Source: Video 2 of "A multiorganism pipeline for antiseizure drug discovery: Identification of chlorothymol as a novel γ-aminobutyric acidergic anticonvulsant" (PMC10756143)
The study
The authors screen a compound library in zebrafish, then test one compound, chlorothymol, in the nematode Caenorhabditis elegans, in mouse and human brain slices and in mouse seizure models.

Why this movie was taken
It belongs to the worm seizure assay. Seizure-prone unc-49(e407) mutants are preincubated for 15 min with or without chlorothymol, then placed in liquid with the convulsant pentylenetetrazol (PTZ, 50 mmol/L) for 15 min; head-bobbing convulsions are counted over 30 s and paralysis is also scored. Videos 1 and 2 are cited together for this assay and the file's caption gives no treatment. From the order, this is most likely a worm given 150 µmol/L chlorothymol and PTZ, with Video 1 the PTZ-only control, but this is unsure. One panel, one worm, colour transmitted-light view; no fluorescent marker, labels, clock or scale bar in the frames shown. Frame interval and scale are not stated; many frames are duplicates (about 361 distinct of 1081).

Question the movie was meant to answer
How do the head and body of the worm move under this treatment, and are there head-bobbing convulsions or paralysis?

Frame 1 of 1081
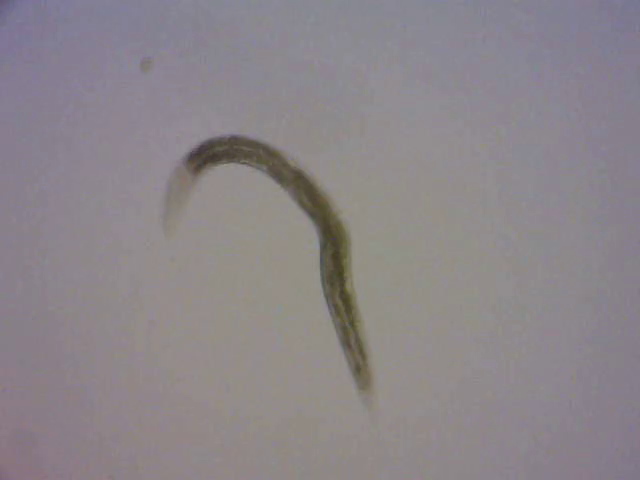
This is a single *C. elegans*, whose body is bent by dorsal and ventral bands of body-wall muscle working against a pressurised, elastic body. Normally, cholinergic motor neurons contract one side while GABA neurons relax the opposite side through UNC-49 GABA-A receptors on the muscle; in the head, GABAergic RME neurons limit how far it swings. The unc-49(e407) mutant lacks this fast inhibition, so its muscle is poorly protected from over-excitation. In other work, PTZ makes such mutants convulse as repetitive head bobs, meaning extension and retraction of the pharyngeal region along the body axis, with a paralysed posterior (PMC6200019). Because this receptor is already lost, PTZ probably acts at least partly through other targets, and any protection by chlorothymol would have to bypass UNC-49.

The head is most likely the clear end, where the transparent pharynx meets the dark, granule-filled intestine at a sharp boundary; the opposite end tapers into a thin tail. The worm now holds one long bend over its front three-fifths, with only a slight opposite kink behind that and a straight hindbody. Muscle length therefore differs between the two sides of the front body, rather than being uniformly shortened. The head is faint and soft-edged, which could mean movement or poor focus. One posture cannot separate swimming, convulsion and paralysis; the timing of head and body movements must decide.

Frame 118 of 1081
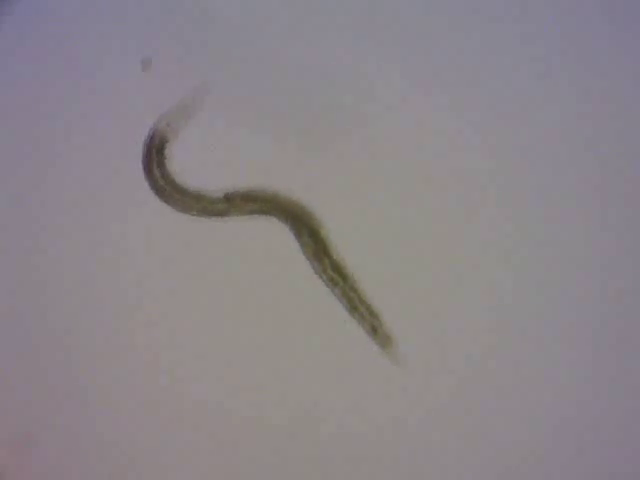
The worm's head and anterior body are not paralysed: they make a smooth, coordinated bend that starts in the head and travels toward the tail. The head first straightens out of its bend, then curves to the opposite side; this new bend deepens and spreads through the front two-fifths of the body. The crest of the original bend shifts back past midbody, where it spans less of the body but stays nearly as tight. Muscle on the two sides is therefore contracting and relaxing in turn, even without UNC-49 inhibition. In other work, B-type cholinergic motor neurons sense the bend ahead of them and pass it backward, which probably explains this order. unc-49 mutants are also known to undulate, though poorly at high speed (PMC7986531).

The rear third stays straight and turns as one piece, so nothing here shows that its muscle is active. The head makes one broad sideways sweep, and its pharyngeal region shows no clear repeated retraction along the body axis. That argues against convulsion here and fits a protected animal, but without the control or a time scale it cannot show that chlorothymol is the cause. The worm makes little net progress.

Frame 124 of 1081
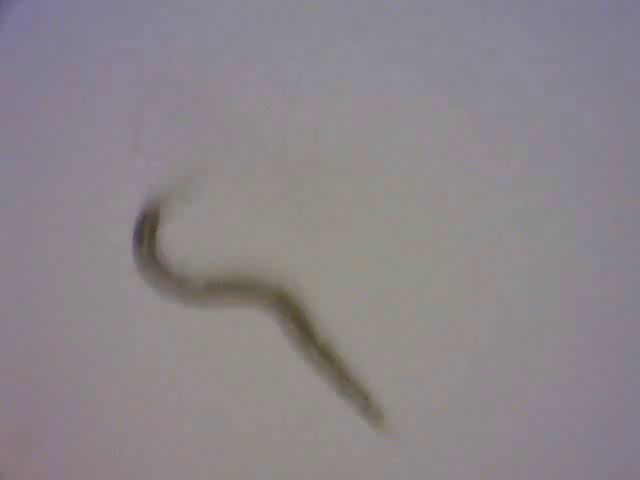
The worm is still near the end of its head sweep, and its bends keep moving slowly, although so little time passes that its posture looks almost held. The deep anterior bend tightens slightly, the old bend past midbody continues to narrow, and the straight hindbody turns a few degrees. The opposing dorsal and ventral muscles therefore keep nearly the same balance of tension, with no sign that the rhythm has stopped.

The animal's large, abrupt displacement is not swimming. Head, midbody and tail shift together, and a nearby particle shifts by almost the same amount, as expected if the dish or the view was moved. Thrust from muscle would carry the worm past the particle, and it gains almost no ground.

The head curls slightly further in the direction it was already bending, which fits the end of the sweep, but blur hides fine movement. The head shows no back-and-forth reversal, so there is no sign of a convulsive bob, and an interval this short says nothing about paralysis.

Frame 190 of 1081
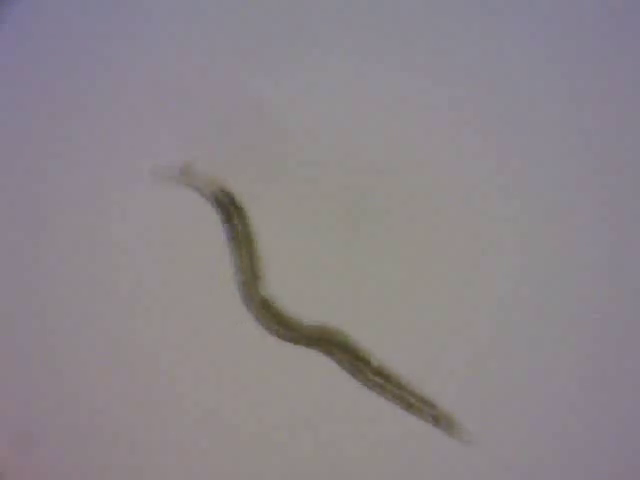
The worm reaches the end of its first sweep and swings its head the opposite way, so the head circuit is alternating between dorsal and ventral sides. The head is almost still at the turning point, then uncurls and arcs across to the other side in one continuous movement. The old anterior bend opens, and its crest moves back from the front quarter toward midbody. The bend behind it keeps narrowing and stops about three-fifths of the way along the body. The body bends keep moving while the head turns, so the head-to-tail wave runs through the reversal without a pause.

Cholinergic head motor neurons such as SMD and RMD probably drive the swing, and their alternation does not need UNC-49 on muscle. The rear third stays nearly straight, so the wave ends before it; the mutation, PTZ or treatment could each contribute. Much of the displacement is shared with a nearby particle, so thrust remains unclear. The head shows no rapid bobs in this interval.

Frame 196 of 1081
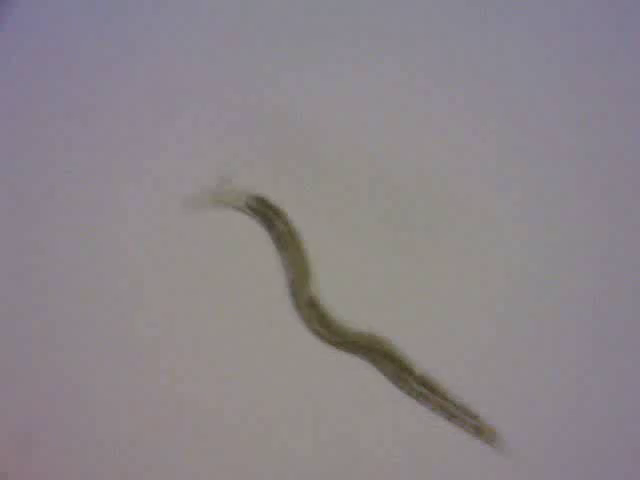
The worm carries its latest head swing into the body, so the head-to-tail wave is still running. The head turns further toward the side it was already facing, and the bend behind it deepens and spreads into the anterior body. The opposite midbody bend and the shallow bend behind it each sit slightly nearer the tail. Muscle on one side of the neck is therefore shortening more while the next segment hands over its bend, as expected if cholinergic motor neurons pass curvature backward.

The whole animal also shifts tailward. A head-to-tail wave should push a worm headward, so this displacement is probably mostly drift or movement of the dish, and it is not good evidence of swimming thrust.

The rear third remains nearly straight, so the wave is still weak there. The head makes no visible reversal, which argues against a convulsive bob, although the few distinct images could miss a very quick one.

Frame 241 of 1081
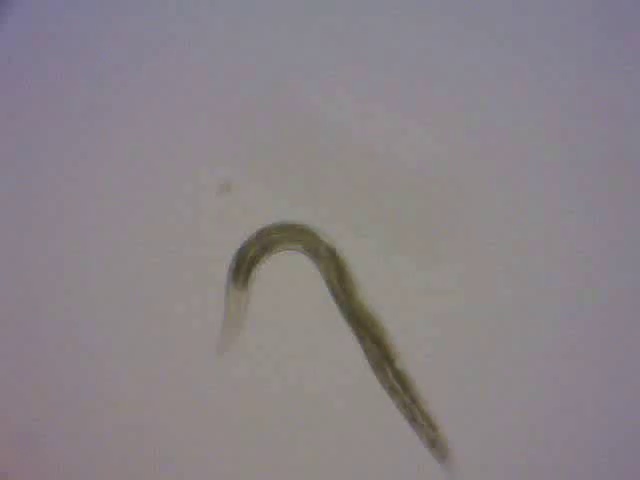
The worm keeps driving the same head swing until its front half forms a deep hook, with muscle on the inner side shortening further and the outer side lengthening. The head turns steadily in one direction, slowing slightly late on, and makes no visible reversal. This is still one broad bend rather than convulsive bobbing.

The hook spreads back toward midbody, while the opposite bend behind it flattens almost completely. That bend fades more than it travels, which strengthens the view that the wave weakens toward the tail. Weak posterior motor drive is one possible cause, although normal swimming in liquid also uses long, C-shaped bends.

The tail swings toward the inner side of the hook. The nearby particle now stays in place, so the worm is probably making this movement itself. The nearly straight rear need not be contracting: in a viscous liquid, the sweeping head would turn the rest of the body the opposite way. Tail movement alone therefore does not rule out posterior paralysis, but the anterior body is clearly active.

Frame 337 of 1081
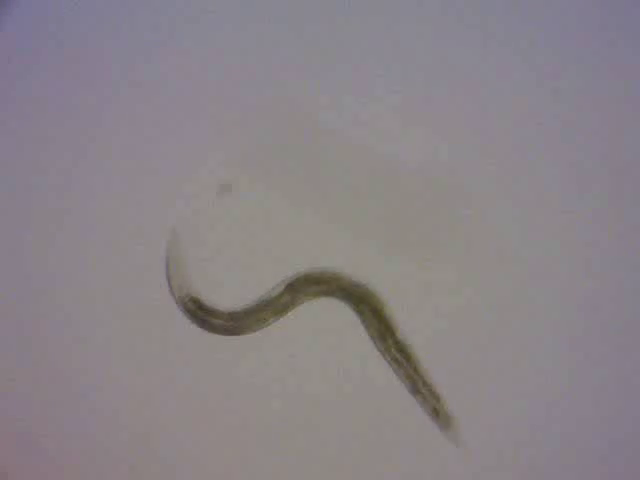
The worm reverses its head swing again, so the alternation between dorsal and ventral head muscle now spans three broad sweeps. The head tip first curls out of the hook, then the whole head arcs smoothly across to the opposite side without visible bobbing. As in the earlier cycles, a new bend forms behind the head while the old hook moves back to midbody and opens.

The hindbody first swings toward the inside of the old bend, then partly back, while the nearby particle stays still. The early swing follows the head's direction of rotation, which simple recoil would not readily produce; it accompanies the old bend moving back and tightening in the body ahead of it. The rear third itself stays straight and turns as one stiff piece, so its swing is no evidence that its own muscle contracts. Posterior paralysis therefore remains possible.

The S-shaped front body resembles crawling more than the C-shaped swimming suggested earlier. If playback is near 30 frames per second, each sweep lasts about four seconds, far slower than wild-type thrashing, so coordination is preserved better than vigour. The treatment's role remains unproven.

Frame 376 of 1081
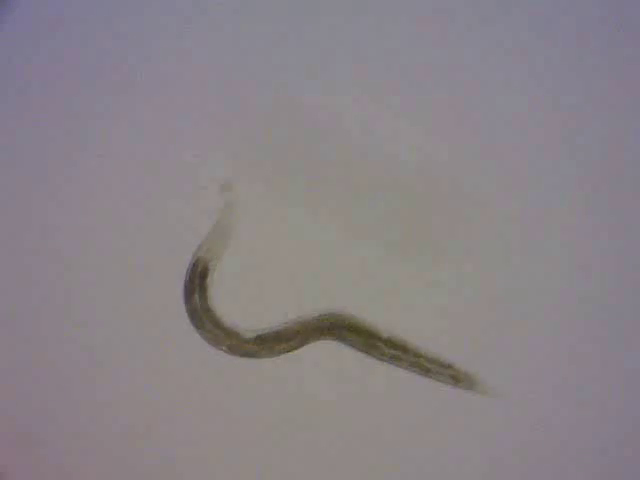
The worm passes its newest bend from the head into the anterior body, so its head-to-tail wave continues through another handover. The neck curvature deepens into a U just behind the pharynx, with muscle on its inner side shortening. The opposite bend moves from midbody to the front edge of the straight hindbody and stalls there. It loses about half of its total angle as the new bend takes over its front edge, but what remains is nearly as tight. The wave thus seems to run into a segment that does not take up the bend, rather than fading gently along the body.

The head turns in one direction and then reaches its turning point, with no visible bobbing. The head itself has straightened and its tip may curve slightly the other way, possibly the start of the next alternation, though it is faint here.

The hindbody swings toward the inside of the U, opposite to the head's rotation, while the nearby particle stays still. Unbending ahead of it and recoil could produce this swing, so it adds no evidence of posterior contraction. The anterior body is plainly not paralysed, but net forward progress remains small.

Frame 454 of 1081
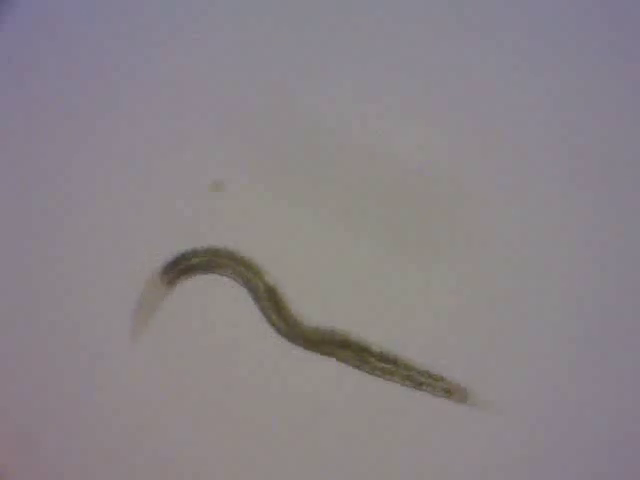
The worm reverses its head swing again, so dorsal and ventral head muscles have now alternated through four broad sweeps. The head moves little at first, then its tip leads a smooth arc from one side of the body axis to the other, slowing near the end without visible bobbing. Its tip nudges the nearby particle slightly as it passes. A new bend forms behind the pharynx, while the old U opens and its crest moves back to midbody, where it shallows. The sweeps begin at fairly even intervals, which points to a working head rhythm rather than random twitches.

The hindbody first swings in the same direction as the head, as in the last reversal, then returns while the head sweeps fastest. The early swing accompanies opening of the opposite bend just ahead of the hindbody, so active muscle or elastic recoil there could cause it. The return could be reaction to the head's sweep. The rear still stays nearly straight and the worm barely advances, so the rhythm persists with weak propulsion.

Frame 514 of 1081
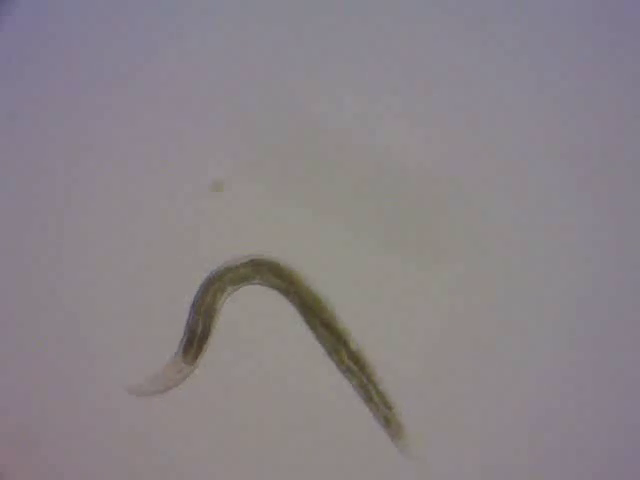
The worm completes its fourth head sweep and begins a fifth reversal, so its head rhythm is still running. The head first turns further into the existing bend; then the tip curls the opposite way while the neck is still bent in the old direction, and the new curve spreads through the pharyngeal region. The head muscles thus switch sides before the body muscles behind them, the order expected if head motor neurons start each wave and motor neurons along the body pass it back. The reversal is a smooth curl with no visible bobbing.

The old bend moves from the neck to near midbody and broadens but stays deep, while the opposite bend ahead of the hindbody is erased. The hindbody swings toward the inside of the old bend and keeps going after the head changes direction. Recoil from the head alone would probably reverse with it, so muscle contraction or elastic release near midbody probably contributes. The rear remains nearly straight, so posterior drive still looks weak.

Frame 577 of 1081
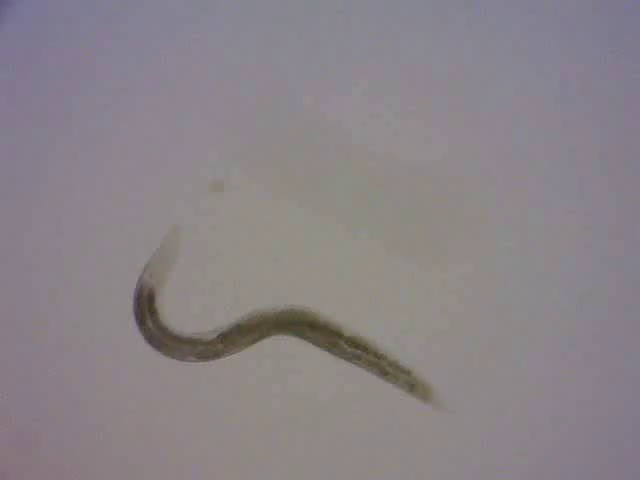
The worm completes its fifth head sweep and passes that bend into the anterior body. The curl begun at the head tip spreads through the pharyngeal region and then the neck, deepening into a U behind the head. The head turns in one direction throughout, with no visible bobbing, so this again looks like a slow locomotor rhythm rather than convulsion.

The old bend stays deep until the new one is established in the neck, then loses more than half of its angle as its crest travels from ahead of midbody to the front of the hindbody. Muscle on its inner side must therefore be lengthening despite the missing UNC-49 inhibition. Falling cholinergic drive and elastic recoil probably suffice at this tempo; in other studies, GABA loss mainly limits fast undulation (PMC7986531).

The hindbody barely moves during the early head curl, then rotates opposite to the head as the midbody bend opens. This fits unbending plus recoil from the larger anterior sweep. The rear remains nearly straight, with little net advance, so posterior drive still looks weak.

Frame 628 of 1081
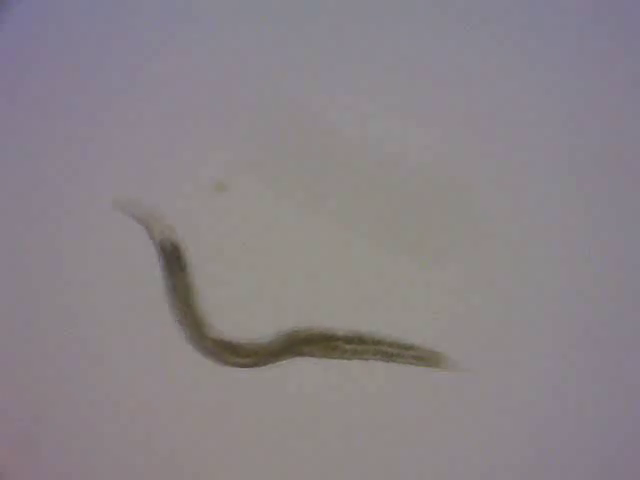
The worm starts a sixth head sweep, so its dorsal and ventral head muscles are still alternating. The head first straightens slowly out of the U behind the pharynx. Its tip then bends to the other side while the anterior body still holds the old curve, and the head swings across fastest at the end. The movement is smooth, with no visible bobbing, which again fits head motor neurons switching first and the body following.

The old U opens into a wider bend that shifts back toward midbody, while the opposite bend behind it shallows. Muscle on the inner side of both bends must be lengthening, through falling cholinergic drive or elastic recoil.

The hindbody rotates in the same direction as the head, and the nearby particle stays still. Unlike in the fourth sweep, it has not swung back even as the head moves fastest, so simple recoil from the head is a poor explanation. Unbending at midbody fits better, actively or passively. The rear stays nearly straight, so posterior drive still looks weak.

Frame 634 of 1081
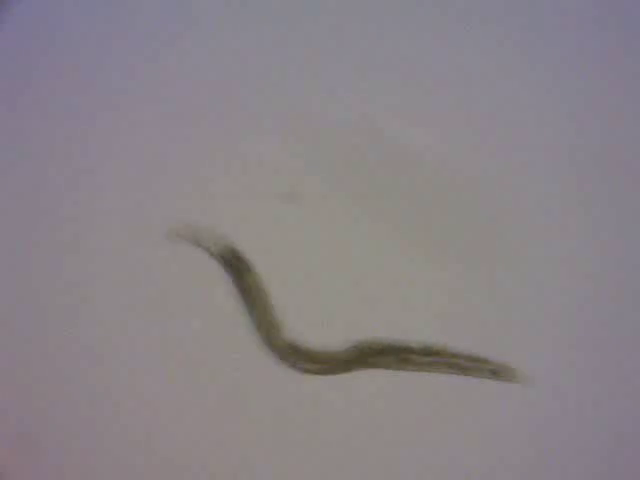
The worm continues its sixth head sweep. Relative to the neck, the pharyngeal region turns further toward the side it had just begun to face, while the old U behind it opens a little more. Muscle along the inner side of that U is therefore still lengthening as the head muscles shorten on the opposite side, so the head keeps its lead over the body.

The worm's abrupt tailward displacement is almost certainly not propulsion. Head, midbody and tail shift by similar amounts along with the nearby particle, as in the two earlier jumps, so the dish or view was probably moved, perhaps to recentre the animal. The brief smear of the anterior body is not a convulsive bob, because that part lies across the direction of the shift, whereas the hindbody lies along it and blurs less.

The hindbody hardly changes shape or angle, so this short interval adds nothing on posterior drive. The head shows no visible reversal.

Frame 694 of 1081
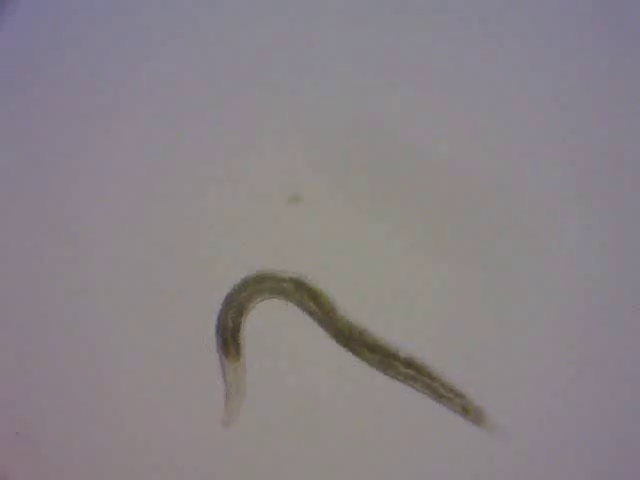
The worm completes its sixth head sweep and hands the bend to the anterior body, so the locomotor rhythm persists. The pharyngeal region turns steadily in one direction, fastest early on, and the curve spreads back until the front half forms a deep hook. There is no visible bobbing. Late in the sweep the head straightens, and its tip curves faintly the other way, probably as the head muscles begin the next switch.

The old bend travels past midbody and shallows on the way until it is almost gone, so muscle on its inner side relaxes or is stretched without UNC-49. As the second sweep ended much the same way, this looks like a repeated cycle.

The hindbody stays almost still during the fastest head turn, then rotates opposite to the head as the midbody opens, with the nearby particle stationary. That delay fits midbody unbending, plus recoil from the larger anterior swing, better than recoil from the head alone. The rear remains nearly straight, so posterior drive still looks weak.

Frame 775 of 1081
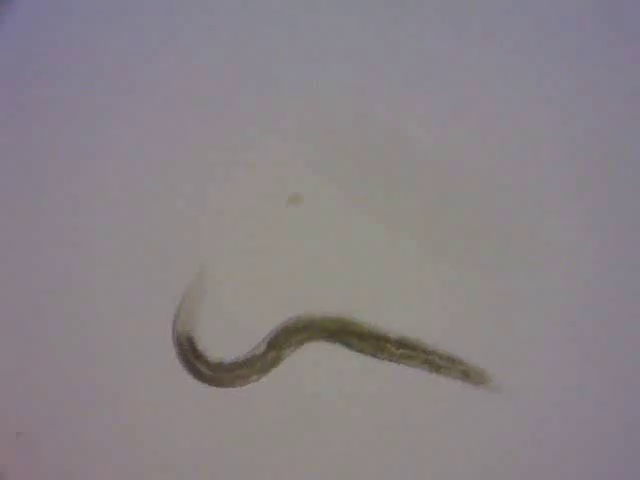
The worm starts a seventh head sweep and carries it through to a deep U behind the pharynx, so dorsal and ventral head muscles are still alternating at a fairly even pace. The head tip leads, which supports the early switch suspected in the last note. The curve then spreads through the pharyngeal region into the neck in one smooth turn, with no visible bobbing or sign of fatigue.

The old bend moves from the anterior body to midbody and stays deep until the new curve reaches the neck. It then loses more than half of its angle but is not yet erased, much as in the fifth sweep. This repeated order suggests that the body muscles follow the head with a consistent lag, probably set by cholinergic motor neurons passing curvature backward.

The hindbody first rotates with the head, then swings back as midbody opens, while the nearby particle stays still. Midbody unbending plus recoil could explain the return. The rear remains nearly straight and net advance is small, so weak posterior drive remains likely.

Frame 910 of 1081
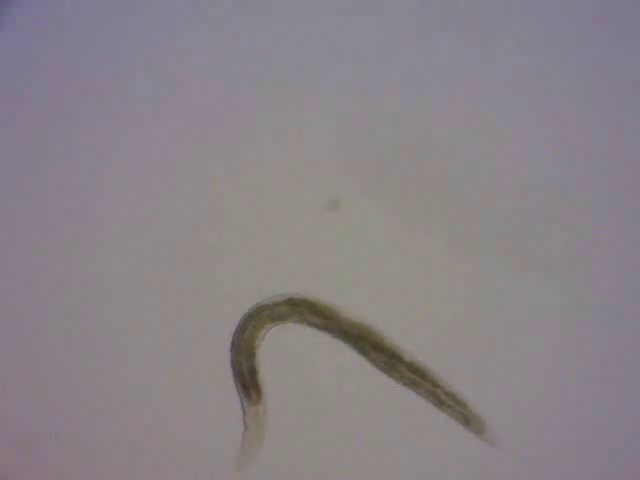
The worm makes its eighth head sweep and hands the bend to the anterior body, so the dorsal–ventral rhythm persists in the front body without visible bobbing. The pharyngeal region first straightens out of the U, its tip curls the other way, and the head arcs across, slowing late on. By the end the front half is a deep hook and the head tip curves slightly outward, probably the start of the next switch.

The old bend moves to midbody and stays deep while the head tip turns, then fades as its crest moves on tailward. Its inner-side muscle therefore still lengthens without UNC-49, probably through falling cholinergic drive and elastic recoil.

The hindbody again rotates first with the head, then back as midbody opens, as in the fourth and seventh sweeps. This repetition ties its swing to the anterior rhythm rather than to independent posterior drive. The rear stays nearly straight throughout, so it could be partly paralysed even though the front body is active. A late shift shared with the particle is not propulsion.

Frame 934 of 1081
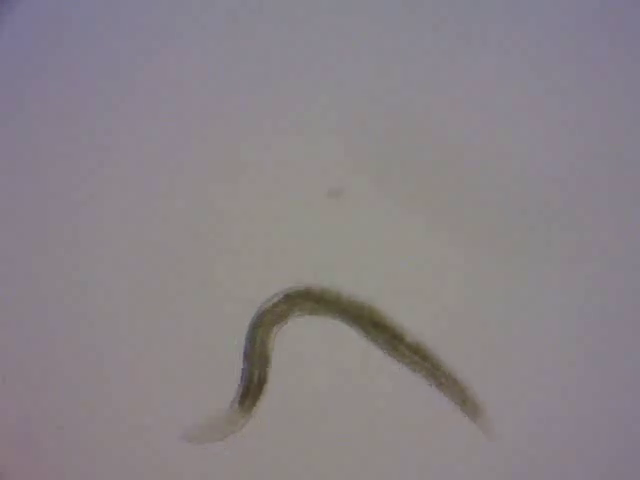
The worm begins its ninth head sweep, which supports the early switch suspected in the last note. The head tip's faint outward curl grows steadily into a bend through the pharyngeal region. By the end it reaches the neck, tilting the front of the intestine, while the old hook behind still faces the other way. Head muscle has thus changed sides ahead of body muscle, again as expected if head motor neurons set the rhythm and cholinergic body neurons follow. The head moves in one direction without visible bobbing.

The old hook opens slightly into a broader arch, and its crest moves toward midbody, so its anterior inner-side muscle is lengthening. The arch ends about two-thirds of the way along the body. The hindbody rotates a little with the head, as at the start of earlier sweeps, but its own curvature changes too little to show that bending reaches the rear. An early shift shared with the particle is not propulsion.

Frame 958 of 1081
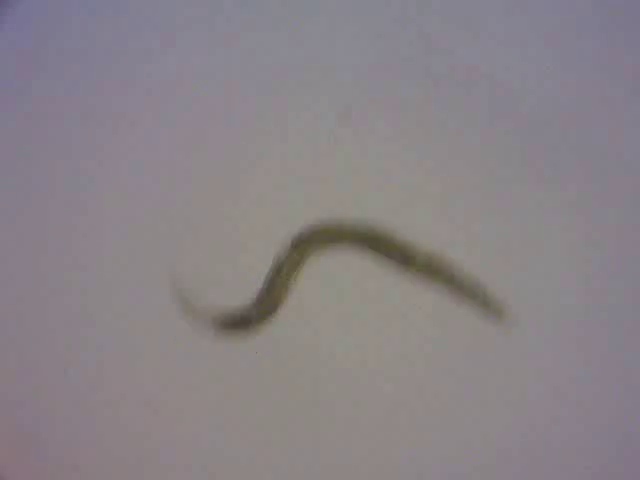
The worm carries its ninth head sweep from the pharyngeal region into the neck, so the head-to-tail handover is still running. The head curls in one direction until it points at slightly more than a right angle to the neck, and the front of the intestine turns with it as the bend behind the pharynx deepens. Neck muscle on the inner side has thus joined the head muscle in shortening, with no visible bobbing reversal.

The old arch near midbody opens into a shallower curve but is not yet erased, so its inner-side muscle is lengthening while the new bend takes hold ahead. The hindbody hardly turns at first, then rotates opposite to the head as the arch opens. That repeats the delay of earlier sweeps and again fits midbody unbending plus recoil. The rear remains nearly straight, so posterior drive still looks weak.

The early displacement of the whole worm is shared with the particle and is not propulsion. The late blur affects the whole worm as the view begins to shift again, so it is not a sign of convulsion.

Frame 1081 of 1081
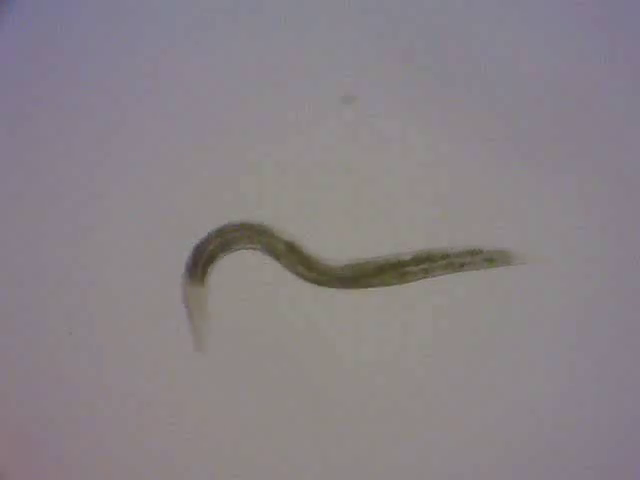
The worm finishes its ninth head sweep and makes a tenth, so its head-to-tail rhythm lasts to the end without visible bobbing or slowing; if anything, the later sweeps are slightly quicker than the first. The U first deepens in the anterior body. The head tip then curls outward while the body holds the old curve, and the head sweeps fastest across to the other side, forming a new hook. The old bend moves to midbody and shallows, so muscle still alternates sides without UNC-49.

The hindbody rotates opposite to the head as the old arch opens, follows the head's reversal for a while, then swings back, repeating the earlier cycles. It does so as a straight, stiff piece, so the rear third shows no active bending. With the particle now stationary, the tail gains almost no ground, supporting weak posterior drive.

Ten ordered sweeps argue against sustained convulsion and against paralysis of the front body, which fits a chlorothymol-protected worm; a partly paralysed posterior remains possible. However, an unaffected individual could look similar, and the treatment is not stated, so protection must be judged against the PTZ-only control and scored populations.

